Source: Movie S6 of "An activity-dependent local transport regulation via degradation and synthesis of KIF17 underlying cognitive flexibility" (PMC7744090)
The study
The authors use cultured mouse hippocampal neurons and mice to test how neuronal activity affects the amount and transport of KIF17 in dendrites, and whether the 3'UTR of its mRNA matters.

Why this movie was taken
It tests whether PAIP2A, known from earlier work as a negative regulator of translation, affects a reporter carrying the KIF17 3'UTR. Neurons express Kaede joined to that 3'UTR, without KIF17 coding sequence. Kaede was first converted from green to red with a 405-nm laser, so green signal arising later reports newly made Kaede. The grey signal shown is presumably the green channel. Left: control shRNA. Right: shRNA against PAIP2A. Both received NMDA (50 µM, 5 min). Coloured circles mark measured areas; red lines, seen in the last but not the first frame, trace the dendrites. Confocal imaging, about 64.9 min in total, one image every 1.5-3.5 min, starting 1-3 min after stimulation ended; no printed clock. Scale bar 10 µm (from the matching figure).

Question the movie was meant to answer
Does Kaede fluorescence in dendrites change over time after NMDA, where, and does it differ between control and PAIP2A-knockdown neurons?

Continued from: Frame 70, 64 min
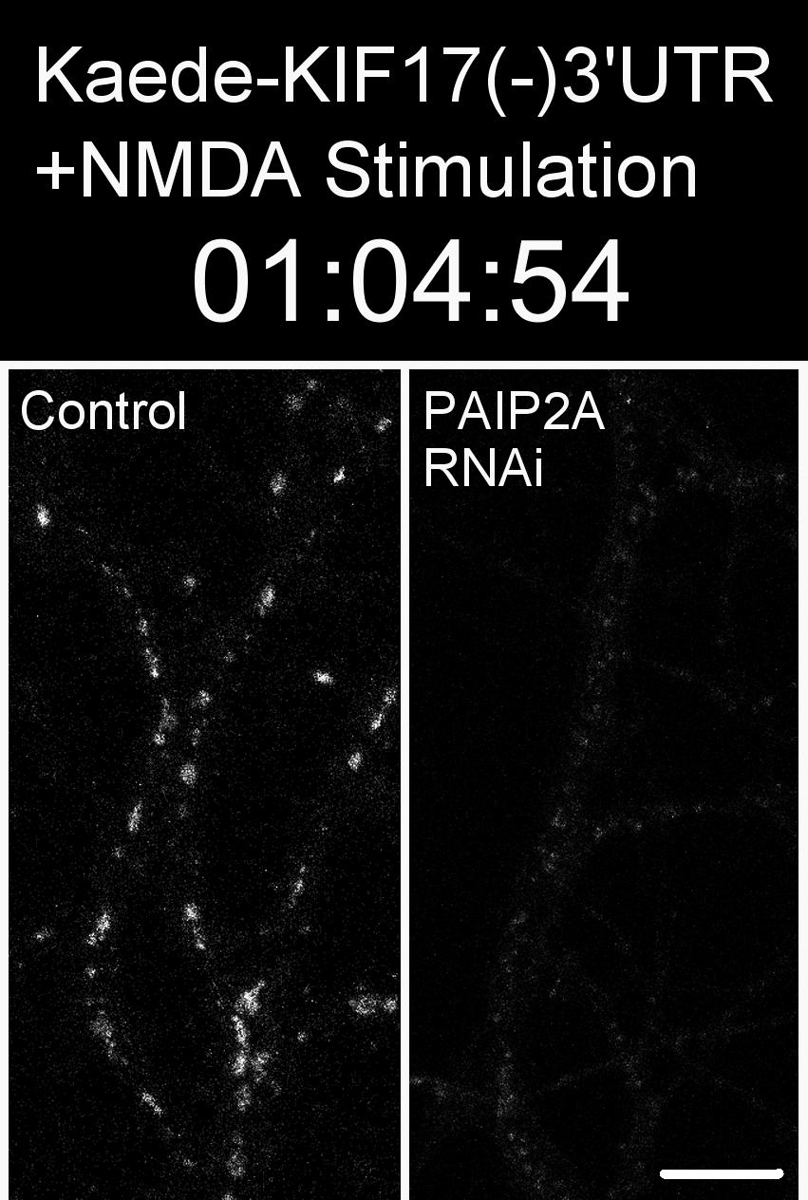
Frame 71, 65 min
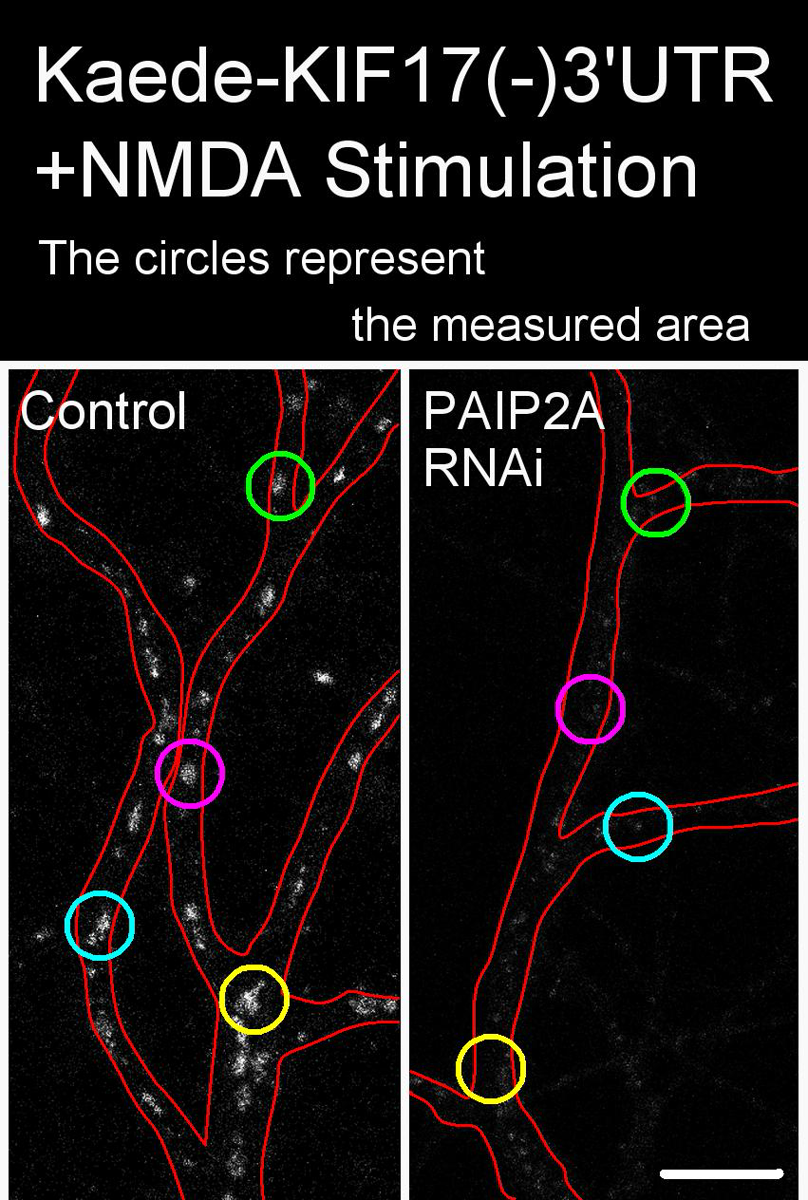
Neither neuron changes here: this is the 1:04:54 image again, with the dendrites traced and the measured areas marked, so no further Kaede was made or moved.

The outlines do bear on what the control spots are. Many are about 1-2 µm across and sit inside smoothly traced shafts mostly 2-4 µm wide, with dim stretches that are not drawn as constrictions. The traces follow the broad, faint bands seen before the spots formed. If they mark the true membrane, this weakens my beading explanation and favours Kaede clumped, held, or repeatedly supplied by local translation, within parts of the shaft. Hand-drawn lines could smooth over swellings, however. A few spots lie outside the traced dendrites, perhaps in untraced processes or autofluorescent material, so not every spot need be reporter.

The control circles fall on bright spots, including the cluster where branches converge, and end about two to four times brighter than they began. The knockdown circles, on dim shaft and branch points, end at roughly 70-90% of their start. Within this pair, the green signal rises locally in the control and not with PAIP2A loss. That could mean the response needs PAIP2A, but one neuron each cannot establish it.

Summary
These dendrites report translation under the KIF17 3'UTR: ribosomes make Kaede, which folds, matures into a green fluorophore and can spread along the shaft. In other work, PAIP2A restrains initiation by weakening poly(A)-binding protein's support for it (PMC3177865), and activity can trigger PAIP2A breakdown. NMDA could therefore lift the brake. From 0 to 8:48 on the clock, both neurons hold only faint signal, probably mostly unconverted Kaede and autofluorescence. Between 8:48 and 11:00 the control's dendritic signal rises by about 70%, first as continuous threads at 9:54, which break into spots by 12:06. The cluster where branches converge brightens further to 31:54; total signal then holds level to 1:04:54. New synthesis probably supplies much of the rise, although a focal shift could sharpen its onset; NMDA-induced swelling or clumping of Kaede could gather it into spots. The PAIP2A-knockdown dendrites develop fine, dim spots, brighten and dim in steps that suggest focus changes, and end below their start. Removing PAIP2A therefore produced no visible surge, whether because translation did not rise or the new protein stayed undetected.

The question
Yes for this pair. In the control neuron, dendritic signal rises after NMDA: it is faint and diffuse at 5:30, brightens along the branches from 9:54, and is spotted at 19:48, 48:24 and 1:04:54, most densely where branches converge. The measured areas end about two to four times brighter. The knockdown neuron never exceeds its starting level, and its measured areas end at roughly 70-90% of it. Companion recordings support synthesis as the source: an unstimulated neuron barely brightens over an hour, while a stimulated one brightens about fivefold. After NMDA, dendrites treated with the translation blocker anisomycin barely brighten, whereas those treated with the transcription blocker actinomycin D do. The control's response is thus consistent with activity-driven translation that needs PAIP2A. The movie cannot prove that PAIP2A loss causes the difference: it shows one neuron per condition, with different starting backgrounds, no rescue, and no view of converted Kaede.

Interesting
First, the control's Kaede brightens as continuous threads within 66 seconds, breaks into spots over the next two minutes, then plateaus. Gathering of existing protein explains the breaking-up, but not the rise before it. The order is clear, the cause of the suddenness uncertain. Imaging converted Kaede and a membrane marker through depth, with and without anisomycin, would separate synthesis, beading and focus.

Second, about 60% of the control spots present at 26:24 are still at the same sites at 1:04:54, although soluble Kaede should spread. Clumped or anchored protein, local resupply or autofluorescent organelles are possible; I am confident of the persistence. Bleaching single spots, and labelling reporter mRNA, ribosomes and lysosomes, would test this.

Third, losing a translational repressor does not visibly raise output. PAIP2A, or its breakdown, might be needed for the response: in a companion recording the calpain inhibitor calpeptin holds back the rise for most of the hour. Already-high synthesis might instead leave no room for more, but that fits poorly with a green pool that did not refill. Confidence is low with one neuron. Resistant PAIP2A rescue, unstimulated knockdowns and puromycin labelling across many neurons would help.

